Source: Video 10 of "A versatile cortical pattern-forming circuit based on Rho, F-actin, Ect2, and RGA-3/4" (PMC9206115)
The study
The authors express Rho regulators in frog and starfish oocytes, eggs and embryos, film the cell cortex live, and compare with a mathematical model. Ect2 is a GEF, which activates Rho; RGA-3/4 and p190RhoGAP are GAPs, which inactivate it.

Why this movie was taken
It compares GAPs in immature Xenopus laevis oocytes. All oocytes express Ect2ΔNLS (Ect2 that cannot be imported into the nucleus) and GFP-rGBD, a probe for active Rho, shown in grey (brighter means more active Rho). The conditions are Ect2ΔNLS alone, or with p190RhoGAP, RGA-3/4 R80E (GAP-dead) or RGA-3/4 WT. They appear to be shown one after another, each named by a label at the top; the file opens with Ect2ΔNLS and ends with Ect2ΔNLS + RGA-3/4 WT. The order in between is not certain. Confocal time-lapse of the cortex, 6 s per frame, played at 20 fps; clock in min:s, which seems to restart for each condition. Scale bar 25 µm.

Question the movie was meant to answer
How is active Rho distributed in the cortex over time in each condition, and does it depend on which GAP is present and on its GAP activity?

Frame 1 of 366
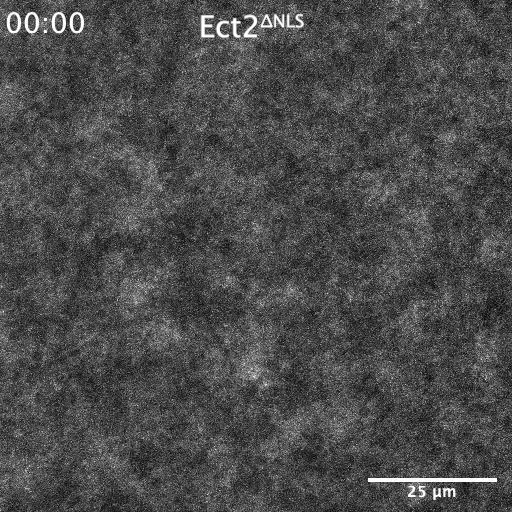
The system is the cortex of an immature Xenopus oocyte, the thin actin-rich layer under the plasma membrane where Rho switches between an active, GTP-bound form and an inactive one. GEFs such as Ect2 load Rho with GTP, and GAPs make it hydrolyse that GTP; active Rho then drives actin assembly and myosin contraction. The immature oocyte is arrested in prophase with a large intact nucleus, which would normally sequester Ect2, so Ect2ΔNLS supplies a GEF that stays in the cytoplasm and can reach the cortex. In other work, Rho promotes its own activation through Ect2, while the actin it builds brings in RGA-3/4 to shut it off, a fast positive and delayed negative feedback that can make a cortex excitable. Adding p190RhoGAP, active RGA-3/4 or GAP-dead RGA-3/4 asks whether patterning needs a particular GAP and its catalysis.

Here, with Ect2ΔNLS alone, active Rho is spread across the cortex without strong pattern: GFP-rGBD gives a grainy, low-contrast signal with faint, soft-edged patches several micrometres wide and no sharp wave fronts. The patches could be slight local differences in Rho activity, or uneven cortex and unbound probe. One frame cannot show whether they move or pulse, and brightness alone does not give the absolute level of active Rho.

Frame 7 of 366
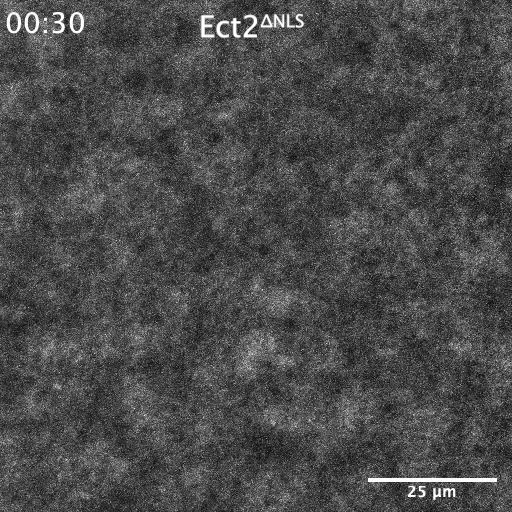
With Ect2ΔNLS alone, the cortex keeps active Rho low in contrast over these 30 s, but its weak rises are moving as well as fading. The most conspicuous GFP-rGBD patch, below the centre, loses signal at its lower edge and gains it above, so its core shifts by about 2–4 µm, roughly 0.1 µm/s. A patch to its left fades over about 10–20 s, and a weak new one emerges below that. Neighbouring patches change independently, which argues against whole-cortex drift or a focus shift and weakens the idea of purely static unevenness.

If these are real Rho fluctuations, Rho is being loaded and hydrolysed locally within tens of seconds, and activation may reach a few micrometres of adjacent cortex. Thirty seconds is too short to tell random turnover from a slow, weak wave. The extra GEF might raise Rho activity broadly while too little delayed inhibition follows to sharpen it, but that is a guess until the GAP conditions are seen.

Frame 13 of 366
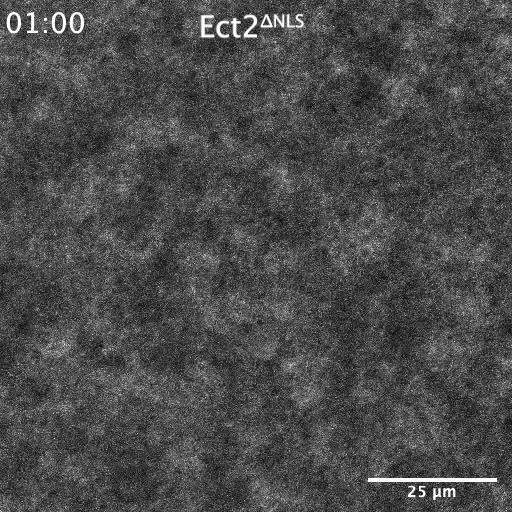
With Ect2ΔNLS alone, the cortex is still low in contrast at one minute, but its Rho activity has largely changed places. The clearest GFP-rGBD patch, just below the centre, keeps its strength until about 0:30 and then fades over the next 30 s. A broad, weak patch above and to its right, no brighter than its surroundings at the start, is now at its peak. A small one far to the left persists. Across the field, places that were bright at the start now tend to be darker than average, and cortex about 8–10 µm from them tends to be slightly brighter.

Random decay would only erase the first pattern; turning it partly into its opposite suggests that each rise in active Rho leaves behind cortex where Rho is inhibited, while activation passes a short way to the side. Probably Ect2's self-amplifying loading is followed by inactivation from endogenous GAPs, so the cortex is weakly excitable. No bright or long front forms, and slight changes in cortex height could add to the pattern.

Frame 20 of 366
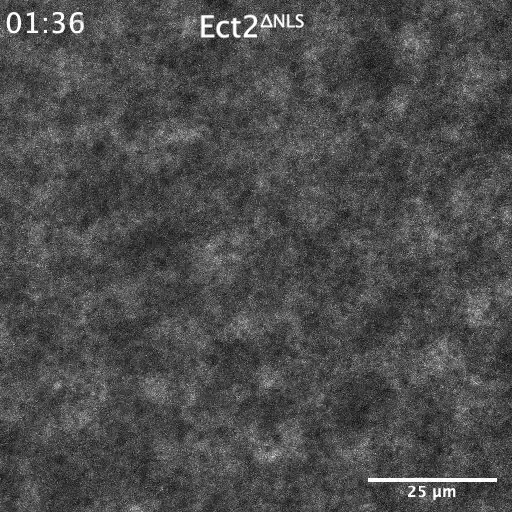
The Ect2ΔNLS-only cortex keeps exchanging weakly active and inactive patches through 1:36. The broad GFP-rGBD patch right of centre fades, and so does the small one far to the left, both within about 20–30 s. Meanwhile two patches near the right side become more distinct and then soften, a narrow streak some 15 µm long stands out above and left of centre, and a small focus emerges low in the field. The patch just left of centre builds steadily from 1:00. Places that were active at 0:30 are now mostly below average, as happened in the first minute.

Because gains and losses occur together, with no lasting rise or fall across the field, Rho activation and inactivation are probably close to balance over the cortex as a whole. The repeated switch after about a minute supports local activation followed by local inhibition rather than random turnover. The streak could be a short stretch of weak wave front, though its contrast is too low to see it recruit cortex ahead. Small changes in cortex height could still contribute.

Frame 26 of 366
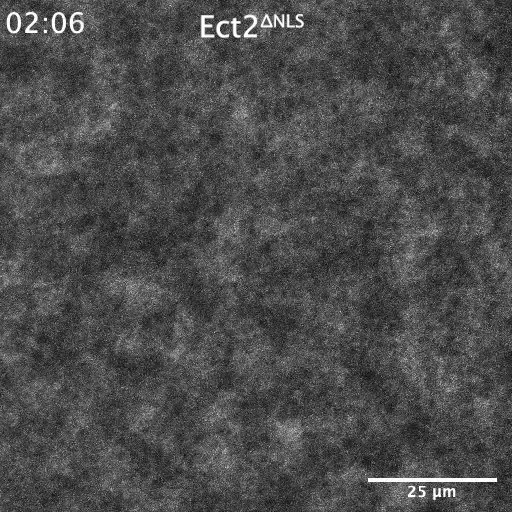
The cortex with Ect2ΔNLS alone stays low in contrast, but by 2:06 its Rho activity is beginning to return to places that were active two minutes earlier. The site just below the centre, bright until 0:30 and dark by about 1:30, is brightening again, and the GFP-rGBD pattern as a whole now resembles the starting one slightly. The small focus low in the field extends up and to the right, then dims at its original edge, so its brightest part moves about 5 µm in 30 s. Near the right side, scattered patches are joining into a long, narrow, upright band of weak activity.

A place that fires, goes dark for about a minute and fires again is what a weakly excitable or oscillating cortex would do. Probably Rho is reloaded by Ect2 once the inhibition left by the previous rise has worn off. The joined band suggests that neighbouring cortex can be activated together over tens of micrometres, though its faintness leaves open separate patches rising in step.

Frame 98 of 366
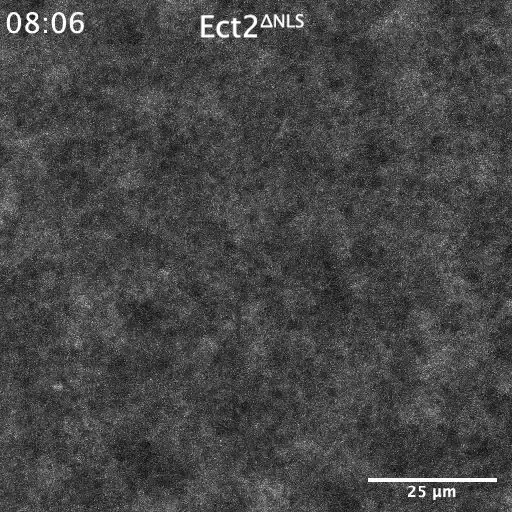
With Ect2ΔNLS alone, the cortex goes on making weak, short-range waves of Rho activity to 8:06, with no strong front. The GFP-rGBD band at the right sharpens by about 2:18 into a narrow line roughly 35 µm long, stays in place and fades by about 2:40. The site below the centre lights up again near 2:20 and 4:30, and across the field a place tends to be dark one minute after a rise and brighter again after about two. Activity shifts sideways at roughly 0.1 µm/s. A broad patch low in the field moves more than 10 µm down and to the right by 6:30, stays until about 7:00 and is gone by 7:36; two patches in the upper left last from about 6:48 to 7:18.

The cortex therefore already has a crude rhythm with Ect2ΔNLS alone. Probably endogenous GAPs and actin supply some delayed inhibition, enough to end each rise and let it recur, but too little or too poorly placed for large, persistent waves. Contrast remains only about a tenth of the mean signal and does not build, which gives a steady baseline for the GAP conditions.

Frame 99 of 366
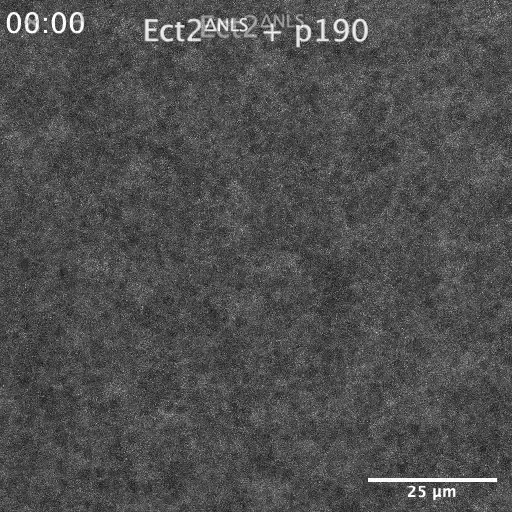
The movie now moves to a different oocyte, whose cortex carries Ect2ΔNLS plus p190RhoGAP, so the change from the last frame is not a response over time. At 0:00 this cortex also holds active Rho in a diffuse state: GFP-rGBD is grainy and nearly even, with only faint soft patches and no front or pulse. It looks flatter than the Ect2ΔNLS-only cortex, but this frame still blends in the previous oocyte, as the overlapping labels show, and blending lowers contrast. I would not yet read the flatness as p190RhoGAP suppressing Rho.

p190RhoGAP tests whether extra GAP catalysis is enough to turn weak, short-range activity into strong patterning. If it is, high-contrast waves should appear in the coming minutes. If the inhibitor must instead arrive late, where Rho has already built actin, p190RhoGAP would probably just damp Rho across the cortex, unless it is recruited in the same way.

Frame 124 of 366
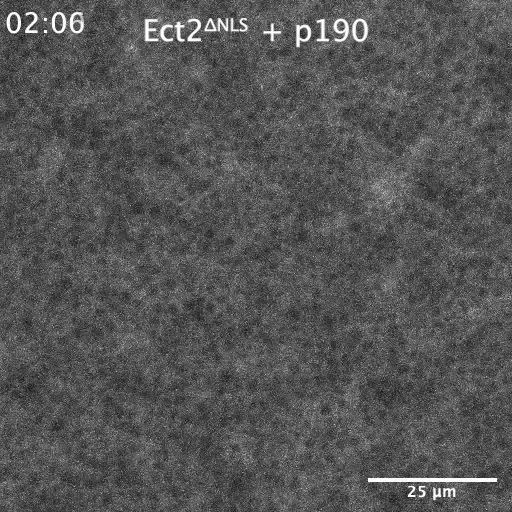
With p190RhoGAP added, the cortex still holds active Rho in a low-contrast state through 2:06, with weak local rises and no strong front. The flatness noted at 0:00 remains now that blending with the previous oocyte has gone: the rises vary by only about half as much, relative to the mean GFP-rGBD signal, as with Ect2ΔNLS alone. A patch in the upper centre is visible from about 1:24 to 1:42 and nearly gone by 2:06. Another, to its right, appears by 1:42, then brightens and broadens to several micrometres, with a faint arm toward the upper right. It grows almost in place, so any spread is short-range. As before, sites tend to be dark a minute after they were bright, though less clearly.

Extra p190RhoGAP therefore neither organises Rho into strong waves nor abolishes its fluctuations, and it may damp them. Probably its inhibition is not coupled to earlier Rho activity, though low expression or an oocyte difference could also explain this. The dark spots of roughly 2 µm across the cortex are probably granules that exclude the probe, so some of the diffuse signal may be unbound GFP-rGBD between them.

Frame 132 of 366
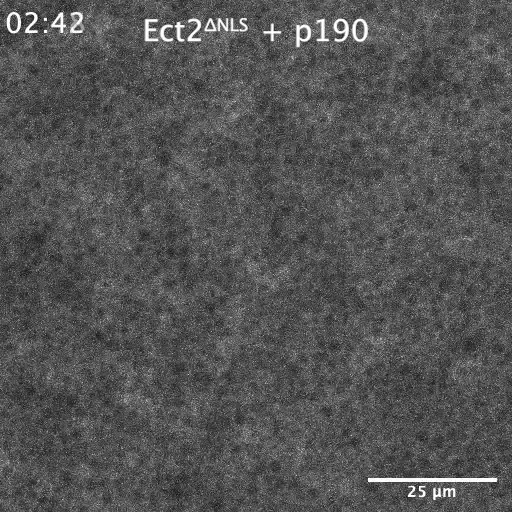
With p190RhoGAP present, the cortex keeps turning Rho over in weak local rises and still forms no strong front by 2:42. The strongest GFP-rGBD patch, the one in the upper right that had been building since about 1:42, is still distinct at 2:12, but loosens by 2:18 and is nearly gone by 2:30. Its faint arm toward the upper right outlasts the core by several seconds, then fades too, without carrying activity further. Fainter patches become visible in the upper centre and just below the centre by 2:36 and persist at 2:42, with no continuous path linking them to the lost one.

The rise therefore lasted under about a minute, similar to many with Ect2ΔNLS alone. Inactivation, by endogenous GAPs, p190RhoGAP or both, probably ends each rise before it recruits much surrounding cortex. The lingering arm could be brief spread or a separate weak rise. So far p190RhoGAP has left the kind of Rho dynamics unchanged; at most it has made most rises weaker, although its expression level is not shown.

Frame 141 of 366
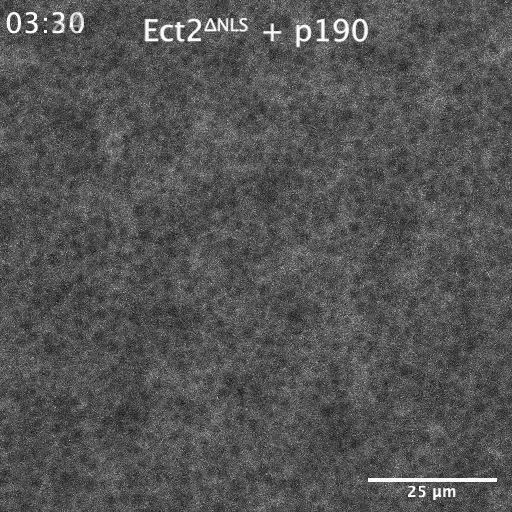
With p190RhoGAP, the cortex continues to produce weak, short-lived rises in active Rho without a strong front. The GFP-rGBD patch just below the centre changes from a small cluster at 2:42 into a slanting streak by about 3:00. Its brightest part lies roughly 5 µm up and to the right by 3:06, then stays nearly in place until 3:18 and is barely distinguishable by 3:30. The upper-centre patch and one at the lower left fade independently, while a small patch emerges in the upper left by about 3:12–3:18 and remains at 3:30.

The slanting patch probably reflects brief activation of adjacent cortex, although local flow or overlapping separate rises could look similar. Its stall and loss suggest that Rho activation can reach a few micrometres but cannot sustain itself. Similar short shifts occurred with Ect2ΔNLS alone, where they were stronger, so p190RhoGAP appears to weaken this activity rather than organise it, if the two oocytes are otherwise comparable.

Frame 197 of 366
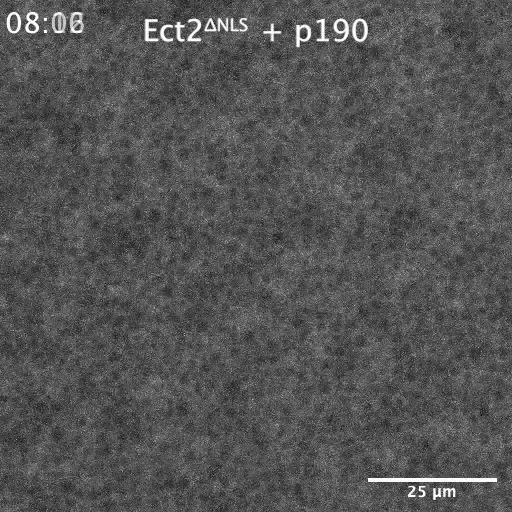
With p190RhoGAP, the cortex is still making weak, local rises in active Rho at about 8:06, with no strong front. Some sites fire again: the upper-right place that peaked near 2:05 brightens once more at about 4:20, at less than half its earlier strength. The clearest late GFP-rGBD patch appears in the upper right by about 7:06 and stays distinct at 7:24. By about 7:40 it has shrunk to a small focus roughly 5 µm further right, and it is lost by 7:54. A fainter patch in the upper left lasts from about 6:18 to 6:48, then disperses.

The faint recurrence suggests that the weak rhythm seen with Ect2ΔNLS alone survives here, but more weakly and less regularly. The late patch probably activates a little adjacent cortex before inactivation overtakes it, though flow or a second separate rise could look similar. p190RhoGAP shows no delayed build-up towards strong waves. If the protein is expressed well, extra GAP catalysis alone is probably not enough: inhibition may need to follow Rho activity in place and time. The RGA-3/4 oocytes will test this more directly.

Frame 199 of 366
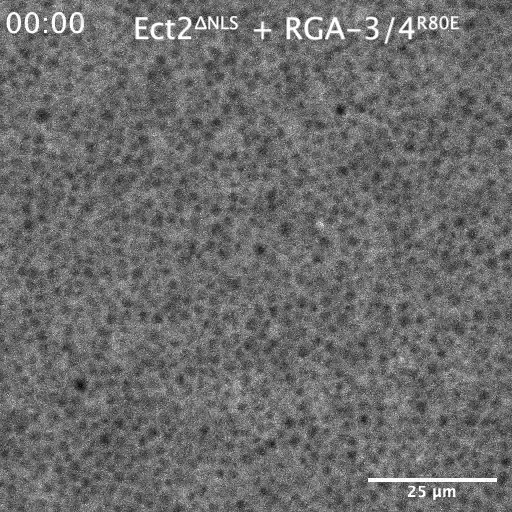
The movie now moves to another oocyte, whose cortex carries Ect2ΔNLS plus GAP-dead RGA-3/4 R80E; the p190RhoGAP oocyte ended at about 8:12 without a strong wave. At 0:00 this cortex holds active Rho diffusely too: GFP-rGBD is nearly even between the dark spots, with only a few faint soft patches, a couple of tiny bright foci near and below the centre, and no front. The signal is brighter and the probe-excluding spots, probably granules, stand out more sharply. That could mean more active Rho, but probe level, focal depth or display scaling could do the same, so I would not read it as an effect of R80E.

R80E most likely removes the arginine finger that GAPs use to speed GTP hydrolysis. It therefore asks whether RGA-3/4 can pattern Rho merely by being present, for instance through binding Rho or actin. If catalysis is needed, this cortex should form no strong waves in the coming minutes.

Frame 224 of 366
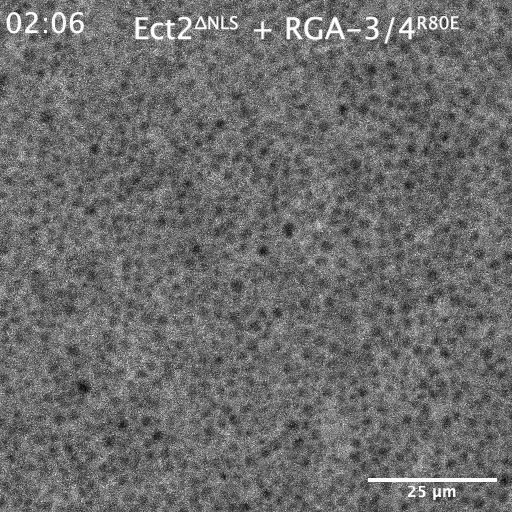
With GAP-dead RGA-3/4, the cortex keeps active Rho diffuse through 2:06, with weak local rises but no travelling front or regular pulse. Two faint GFP-rGBD patches low in the field, already present at 0:00, are clearest at about 0:18–0:24, weaken by 0:42 and have largely dispersed by 1:00, without activity passing into neighbouring cortex. Another patch, slightly further right, emerges between about 1:24 and 1:48 and is still there at 2:06. The largest probe-excluding spots move less than about 1 µm, so bulk cortical flow is unlikely to explain this turnover, though small changes in cortical height could. The tiny bright focus near the centre stays put throughout and is probably a fixed structure rather than a Rho pulse.

So far, the mutant's presence does not organise Rho into waves. It could still bind Rho or actin, but without catalysis it probably cannot supply the delayed inactivation that follows a rise. Its expression is not shown, and only active RGA-3/4 can test that reading.

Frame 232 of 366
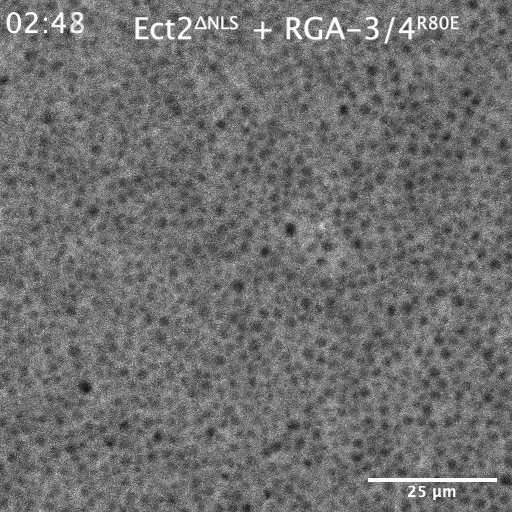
With GAP-dead RGA-3/4, the cortex goes on replacing weak, local rises in active Rho through 2:48, still without a front or regular pulse. The GFP-rGBD patch low in the field that emerged by 1:48 softens from about 2:18 and is nearly gone by 2:30, and a fainter one in the lower left disperses over a similar time. Neither passes activity to its neighbours. Meanwhile a patch several micrometres wide becomes distinct just below and around the tiny fixed focus near the centre by about 2:30, and stays in place through 2:48.

The large probe-excluding spots barely move, so these changes are probably local Rho turnover rather than flow. The fixed structure might favour Rho activation nearby, but one overlap could be chance. Endogenous GAPs probably still end each rise, while the catalytically dead protein shows no sign of organising them into waves.

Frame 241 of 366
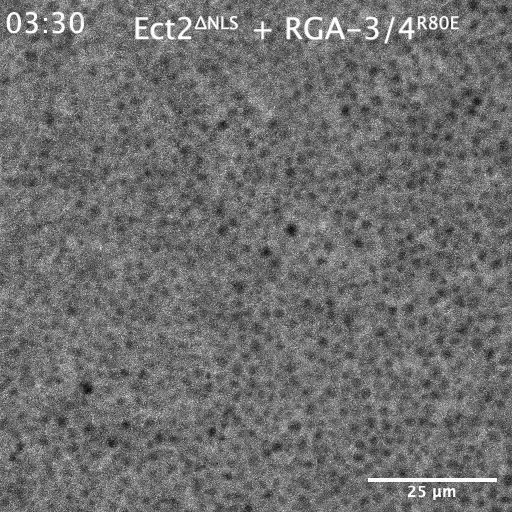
With GAP-dead RGA-3/4, the cortex still turns active Rho over in weak, separate rises through 3:30, without a front or regular pulse. The GFP-rGBD patch around the tiny focus near the centre softens from about 3:00 and has largely merged into the background by 3:30, so it lasted about a minute. A faint slanting streak in the upper centre, already present at 2:48, becomes clearer by about 3:12–3:18. Its brightest part ends up several micrometres further down and to the right, but it stays narrow and recruits no wider area.

The large probe-excluding spots again move less than 1 µm, so the streak's shift is probably short-range Rho activation or overlapping rises rather than flow. The tiny focus also dims by 3:30, so my reading of it as a permanent fixed structure is less secure; a slight focus change could hide it. The mutant protein still gives no sign of supplying wave-forming inhibition.

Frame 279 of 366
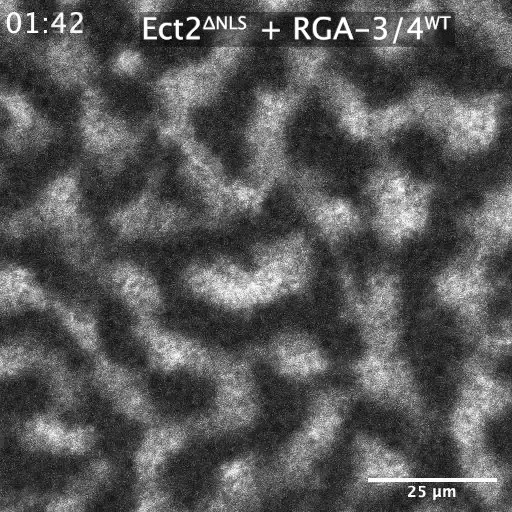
The movie has moved to another oocyte, where Ect2ΔNLS plus active RGA-3/4 turns the cortex into a field of strong Rho waves. The GAP-dead oocyte stayed diffuse to its end near 4:54. Here, GFP-rGBD already marks bands and crescents of active Rho roughly 6–8 µm wide at 0:00, separated by dark cortex, so their onset is not seen. Over 15–20 s bands shift, break and rejoin, and some free ends curl like spiral tips. Within about a minute most active and inactive sites have exchanged places, and by 1:42 the opening arrangement is partly back. The pattern fills the field and keeps its scale and contrast, whereas the earlier oocytes showed only faint rises.

An inactivator therefore sharpens Rho activity rather than simply damping it. Probably Ect2 drives local self-amplifying activation, then RGA-3/4, in other work drawn in by Rho-induced actin [PMC12324453], switches Rho off behind the front and leaves a refractory zone. With Ect2ΔNLS alone the same loop may run weakly on endogenous inhibitors. If expression is comparable, R80E shows that GAP catalysis is needed, and p190RhoGAP suggests catalysis alone is not enough. RGA-3/4 recruitment and actin are not imaged here.

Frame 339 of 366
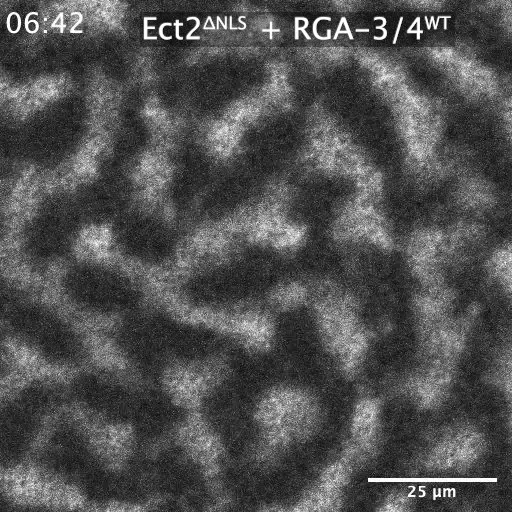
With active RGA-3/4, the cortex is still excitable at 6:42 and sustains self-renewing Rho waves, with bands about as wide as at 1:42, though their contrast has eased by roughly a fifth and then levelled off. One GFP-rGBD band shows real propagation: it lies just above the centre at 4:36, moves toward the upper field while stretching into a slanting bar, and by 6:42 has gone roughly 20 µm, about 0.16 µm/s. It then sits about where an earlier bar lay at 4:54, and a new band occupies its own starting place. Across the field, the time between successive rises at one place is just under two minutes and hardly changes.

Each patch of cortex therefore probably fires, is switched off by RGA-3/4, and recovers before the next front. The recurrence suggests persistent spiral-like cores: points around which all stages of the cycle meet stay within several micrometres of their places, though I cannot follow one through full rotations by eye. The steady travel also argues against random flicker. RGA-3/4 thus seems to supply renewable inhibition; the mild loss of contrast could be bleaching or somewhat less active Rho at the crests.

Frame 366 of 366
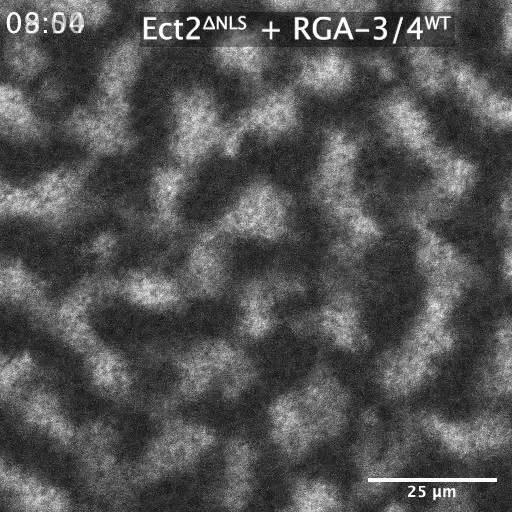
With active RGA-3/4, the cortex keeps cycling between Rho activation, shut-off and recovery until the movie ends near 9:00, and much of the wave pattern now repeats almost as a unit. The round GFP-rGBD patch in the lower centre at 6:42 strengthens until about 6:55, fades by 7:30, leaves its site dark around 7:40–8:00, and is bright again from 8:30. The arrangement around it returns too: bands at 8:30 resemble those at 6:42, and those at 8:54 resemble 7:00, with small displacements. That gives a period of about 115 s, the same as earlier in this oocyte.

This strengthens the idea of persistent wave sources, such as spiral cores, which would set the rhythm by re-exciting cortex soon after it recovers. The imperfect match suggests that they drift or that fronts collide. Contrast does not run down over these minutes, so Rho is probably being reloaded by Ect2 as fast as RGA-3/4 inactivates it. Only active RGA-3/4 organised strong, field-wide waves here; with p190RhoGAP or R80E active Rho stayed low in contrast, although comparable expression remains an assumption.

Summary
The oocyte cortex switches Rho on through GEFs and off through GAPs, and GFP-rGBD reports the balance. With Ect2ΔNLS alone (0:00 to about 8:06), active Rho stayed low in contrast but was not featureless. Weak patches, and once a 35 µm line, rose and faded in under a minute, shifted sideways at roughly 0.1 µm/s, and tended to return after about two minutes. A second oocyte with added p190RhoGAP, followed to about 8:12, behaved similarly but about half as strongly. A third, with GAP-dead RGA-3/4 R80E, showed only faint, slower changes and no clear spread to about 4:54.

With active RGA-3/4, another oocyte's cortex was full of high-contrast Rho bands from 0:00, so their onset was not seen. The bands travelled at roughly 0.15–0.2 µm/s, and local activity returned about every 115 s until near 9:00; contrast eased by about a fifth in the first five minutes, then held. Probably Ect2 drives self-amplifying Rho activation, and RGA-3/4 arrives later, in other work through Rho-induced actin [PMC12324453], switching Rho off and leaving the cortex briefly refractory. Neither RGA-3/4 nor actin was imaged here, so that sequence is inferred.

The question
Active Rho fluctuates in weak, short-range waves with Ect2ΔNLS alone (frames 1–98), more weakly with p190RhoGAP (99–198), and stays nearly uniform with R80E (199 to about 257). It forms strong, sustained, field-filling waves only with active RGA-3/4 (about 259–366); the kymograph shows the change sharply. The R80E comparison indicates that strong waves need RGA-3/4's GAP activity, and the p190RhoGAP comparison suggests that adding any GAP is not enough.

The movie clearly answers how Rho is distributed, but only partly why. It shows one oocyte per condition, expression and p190RhoGAP activity are not shown, the R80E sequence is shorter, and brightness, focal depth and weak-wave amplitude cannot be compared safely between oocytes.

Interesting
1. Rho waves repeatedly meet at one place. In the kymograph, activity reaches the middle of the line about a minute after the ends, then goes dark, and the direction of travel in the surrounding cortex points toward that place from both sides in both halves of the sequence. Opposing fronts probably annihilate in refractory cortex. I am fairly sure that they converge, less sure why they stop; imaging RGA-3/4 and actin at the meeting point would test it.

2. The weak activity with Ect2ΔNLS alone has nearly the same rhythm as the strong waves: roughly 125–135 s against about 115 s. In the study's other frog oocyte movie (Video 8), Ect2ΔNLS alone also shows weak moving patches at a rhythm close to that of its strong waves, while the control oocyte shows none. Active RGA-3/4 may therefore amplify a slow loop that Ect2 already starts with endogenous inhibitors, rather than create it. My confidence is moderate; depleting endogenous RGA-3/4 or disrupting actin in Ect2ΔNLS oocytes would test it.

3. The strong waves keep a steady beat. The median interval stays near 115–119 s through the sequence, and dozens of points around which the wave cycle turns stay within several micrometres for most of it, as anchored spiral cores would. My confidence is moderate, because only about four cycles are seen; longer recordings with wave cores tracked would test whether they set the rhythm.

